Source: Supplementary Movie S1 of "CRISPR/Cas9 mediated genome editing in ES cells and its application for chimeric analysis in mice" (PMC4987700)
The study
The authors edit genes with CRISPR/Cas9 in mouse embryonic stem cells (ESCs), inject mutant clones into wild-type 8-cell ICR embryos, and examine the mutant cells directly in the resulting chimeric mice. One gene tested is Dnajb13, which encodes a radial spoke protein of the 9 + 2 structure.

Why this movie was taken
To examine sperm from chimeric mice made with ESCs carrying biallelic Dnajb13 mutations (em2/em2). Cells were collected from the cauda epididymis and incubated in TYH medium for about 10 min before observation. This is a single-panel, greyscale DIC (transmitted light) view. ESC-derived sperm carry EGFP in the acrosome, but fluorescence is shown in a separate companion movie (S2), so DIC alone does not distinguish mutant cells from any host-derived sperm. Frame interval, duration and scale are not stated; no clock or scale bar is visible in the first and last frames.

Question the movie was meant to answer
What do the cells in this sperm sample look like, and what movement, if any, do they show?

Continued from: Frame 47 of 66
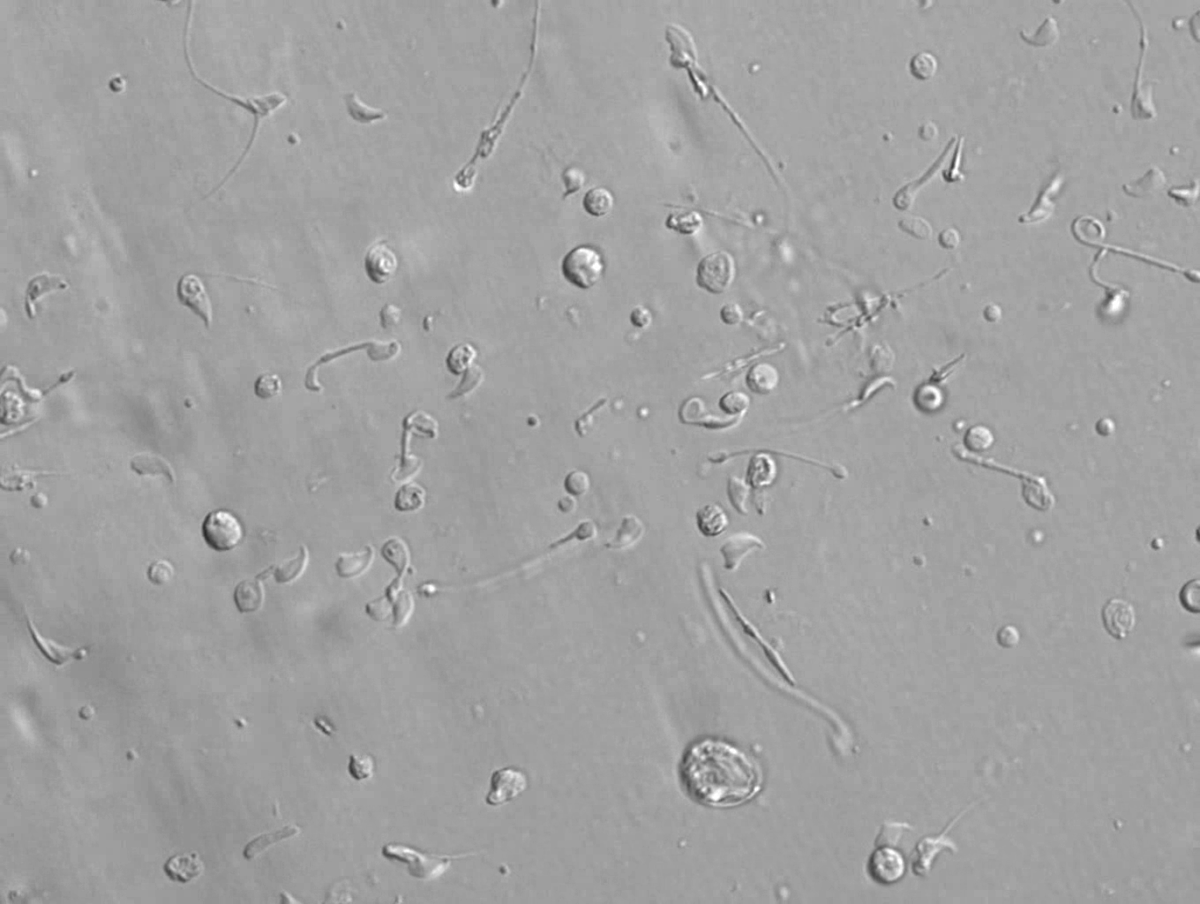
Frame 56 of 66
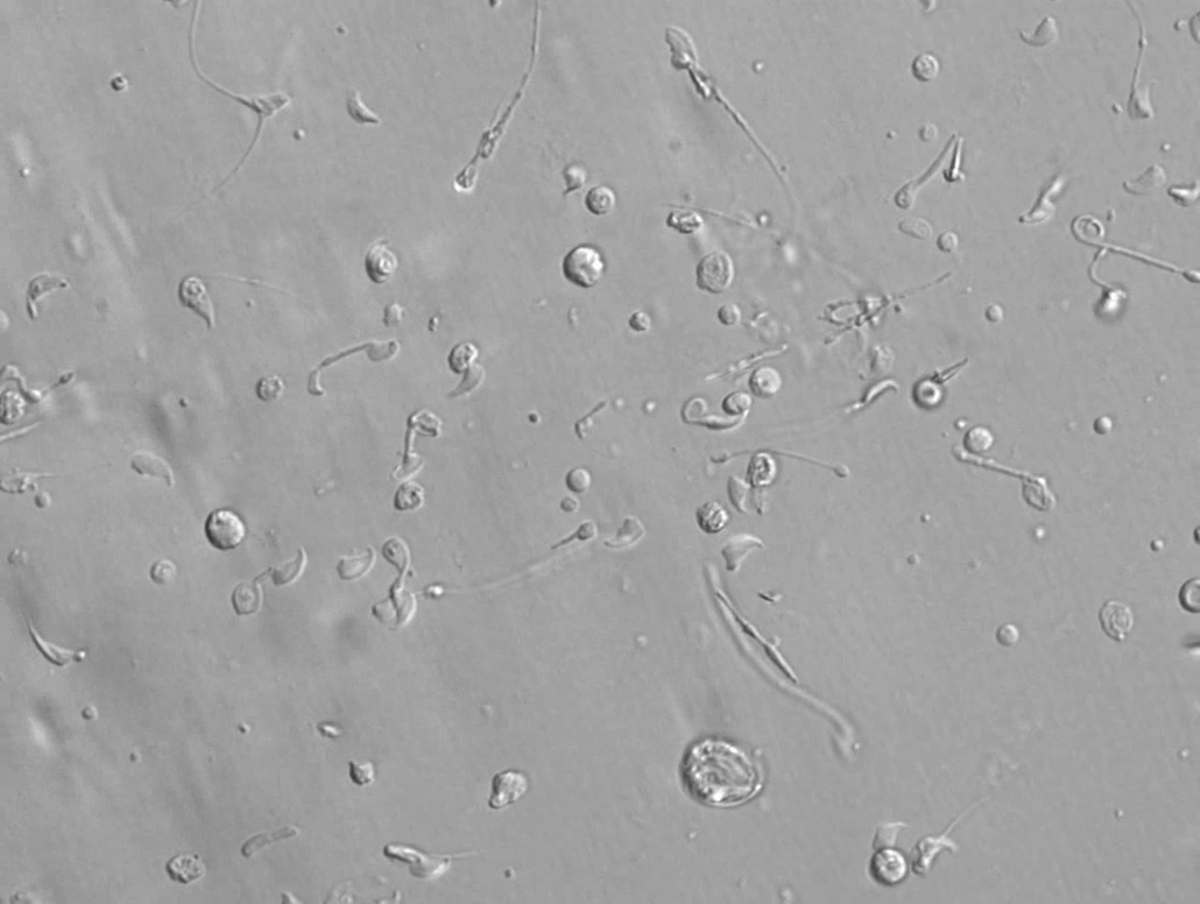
The sperm still show no flagellar beat. The looped tail and the kinked tail with its bulky midpiece keep their curvature, but the long tail between the head groups bows further: the part near its beaded end flattens by about 5 degrees while the part near the other end keeps its slope. The beaded end again creeps toward the other, and a fine thread now shows between it and the neighbouring heads. The bow deepens in place without travelling, so passive buckling remains likelier than dynein-driven bending, though a very slow active change cannot be ruled out.

One free, tailless hooked head turns to a steeper angle, by nearly 20 degrees, without changing shape. With no flagellum visible to drive it, weak flow or thermal rotation is the likely cause. The dense speck beside the faint flagellum swings from upright to flat, and the particle below the joined heads also flattens as it drifts. The faint curved flagellum closes on the neighbouring fragment, its upper end moving somewhat more than its lower end, so it drifts and pivots slightly.

More of the teardrop-shaped cell's filament is now visible, starting near the head and still almost straight. That favours a slender tail tilting through focus, though attachment remains unproven.

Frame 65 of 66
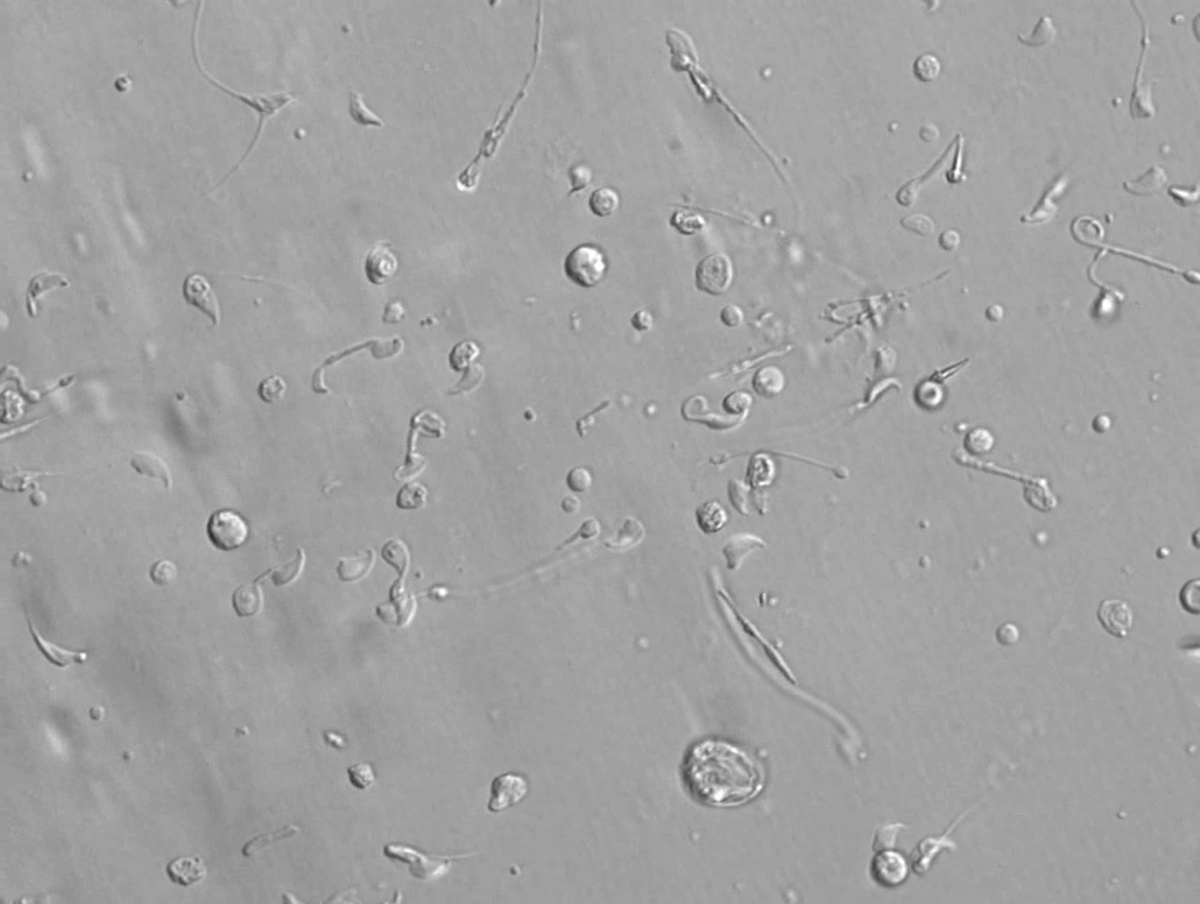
The sperm end the recorded series without a visible flagellar beat, and this interval adds only passive drift. The looped tail and the kinked tails keep their curvature, and the long tail between the head groups stays bowed as its beaded end creeps a little further. Many cells on the same side creep slightly together, while some small particles move the opposite way, as uneven local flow would produce. The faint curved flagellum shifts a little with its shape preserved, and the speck beside it turns from flat to upright.

The teardrop-shaped cell's filament stays near the head and straight, still without a clear junction.

Paralysis may be only part of the defect. In *Chlamydomonas*, mutants with missing or depleted radial spokes can still build full-length flagella, which are paralysed or only twitch (PMC8789290), whereas mice lacking the radial-spoke-associated protein CCDC189 make coiled, curved or short sperm tails (PMC10437088). The stubs and thickened tails here suggest that flagellar construction also failed, probably during spermiogenesis. DIC alone cannot assign that to Dnajb13 loss, and breakage or cell death could contribute.

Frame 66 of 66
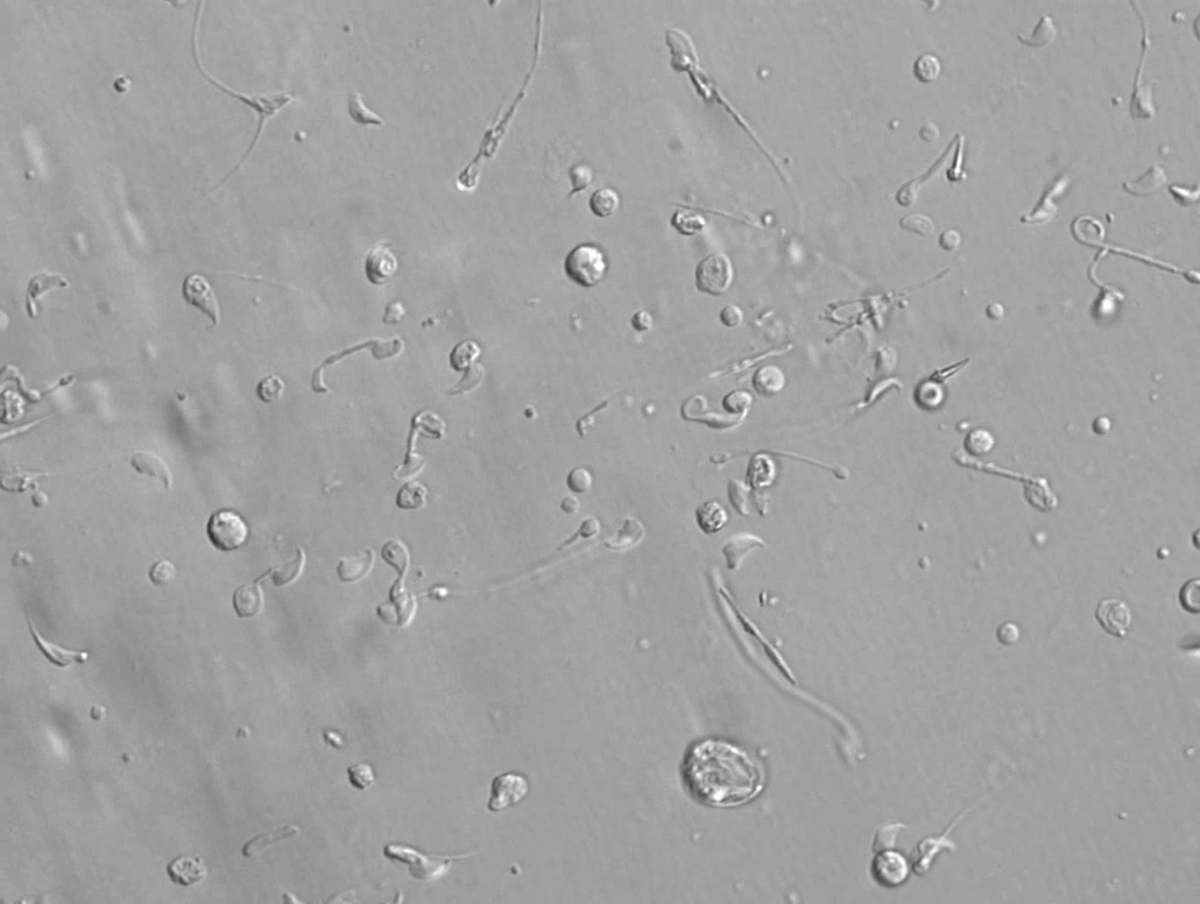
The sperm did not visibly change over this last frame step. The looped tail, the joined heads and the stub-tailed cells keep their shapes, the teardrop-shaped cell's filament stays straight beside its head, and no flagellum starts or carries a bend. A few round bodies shift very slightly, no more than the passive drift seen before.

Too short an incubation is unlikely to explain this stillness. In normal mouse sperm, hyperactivation takes much longer to develop in TYH, but ordinary beating starts soon after release from the cauda, as bicarbonate and calcium raise cAMP. These cells fail to show even that basal beat, so the block probably lies in the flagellum itself or in cell viability. A viability stain, or an ATP and cAMP test on demembranated tails, could separate those two; linking the failure to Dnajb13 still requires the EGFP label.

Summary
A mouse sperm swims when dynein slides the doublets of its 9 + 2 axoneme and radial spokes help turn that sliding into a travelling bend. This cauda sample shows little sign of that machinery working. At frame 1 many hooked heads lack a visible tail or carry a short, thick stub, some are joined to other bodies, and longer tails are often looped, kinked or uneven. Round cells and one large granular cell lie among them.

From frame 1 to 66 no flagellum visibly carries a travelling bend; the frame interval is unknown, so no rates can be given. Movement looks passive: most bodies creep in one common direction, small ones wander and tumble, and the faint curved flagellum drifts and pivots toward a fragment. The hooked head with a thick, bent stub turns by about 30 degrees, head and stub together. The long tail between the head groups slowly bows, from nearly straight at frame 1 to clearly curved by frame 56, as its beaded end creeps toward the other end. The filament beside the teardrop-shaped head drifts with that cell at a constant distance; only its near end fades (about frames 26–38) and returns, probably by tilting through focus.

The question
The movie answers clearly for appearance and largely for movement. The sperm are mostly malformed, with absent, stubby, looped or thickened tails (frame 1), and show no visible beating or progressive swimming. The looped and kinked tails have the same curvatures in frames 1, 26, 44, 56 and 66, and the consecutive frames 44–46 and 46–47 show no bend either. The one tail that changes shape bows gradually, without reversing or passing on a wave, which fits passive buckling better than beating. Very small or slow bending cannot be excluded, nor can swimmers outside this field. This DIC movie does not show cause. The companion fluorescence movie shows the same field, and its EGFP crescents match several of these hooked heads, including tailless ones, the head with the thick, bent stub and a long-tailed sperm; these labelled heads also only drift or turn. The supplement names the cells here as tailless Dnajb13 knockout sperm. Without viability staining or a wild-type control, DNAJB13 loss, poor tail assembly, breakage and cell death still cannot be fully separated.

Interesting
Many heads keep a recognisable hook although their tails are absent or stunted. Nuclear shaping may therefore proceed partly independently of tail assembly. Confidence is moderate, because some tails may have broken off. Electron microscopy and staging of testis sections, with tubulin and manchette staining, would show where assembly fails.

Several heads are joined to heads or round bodies by stalks, and stub-bearing cells moved as stiff units. This could mean retained cytoplasm or persistent intercellular bridges. Confidence is low to moderate, since cells may simply have stuck together. Membrane dye, TEX14 staining and electron microscopy would test for continuity.

No normal swimmer appears, although a chimera could contain host-derived sperm. In the companion movie some hooked heads in this field carry no visible EGFP, and they do not swim either. They may be mutant cells that lost the acrosome or lie out of focus, or host sperm that are also immotile, which would point to death or a poor epididymal environment. Confidence is low. EGFP counts over many fields, with genotyping of germ cells and a viability stain, would test this.

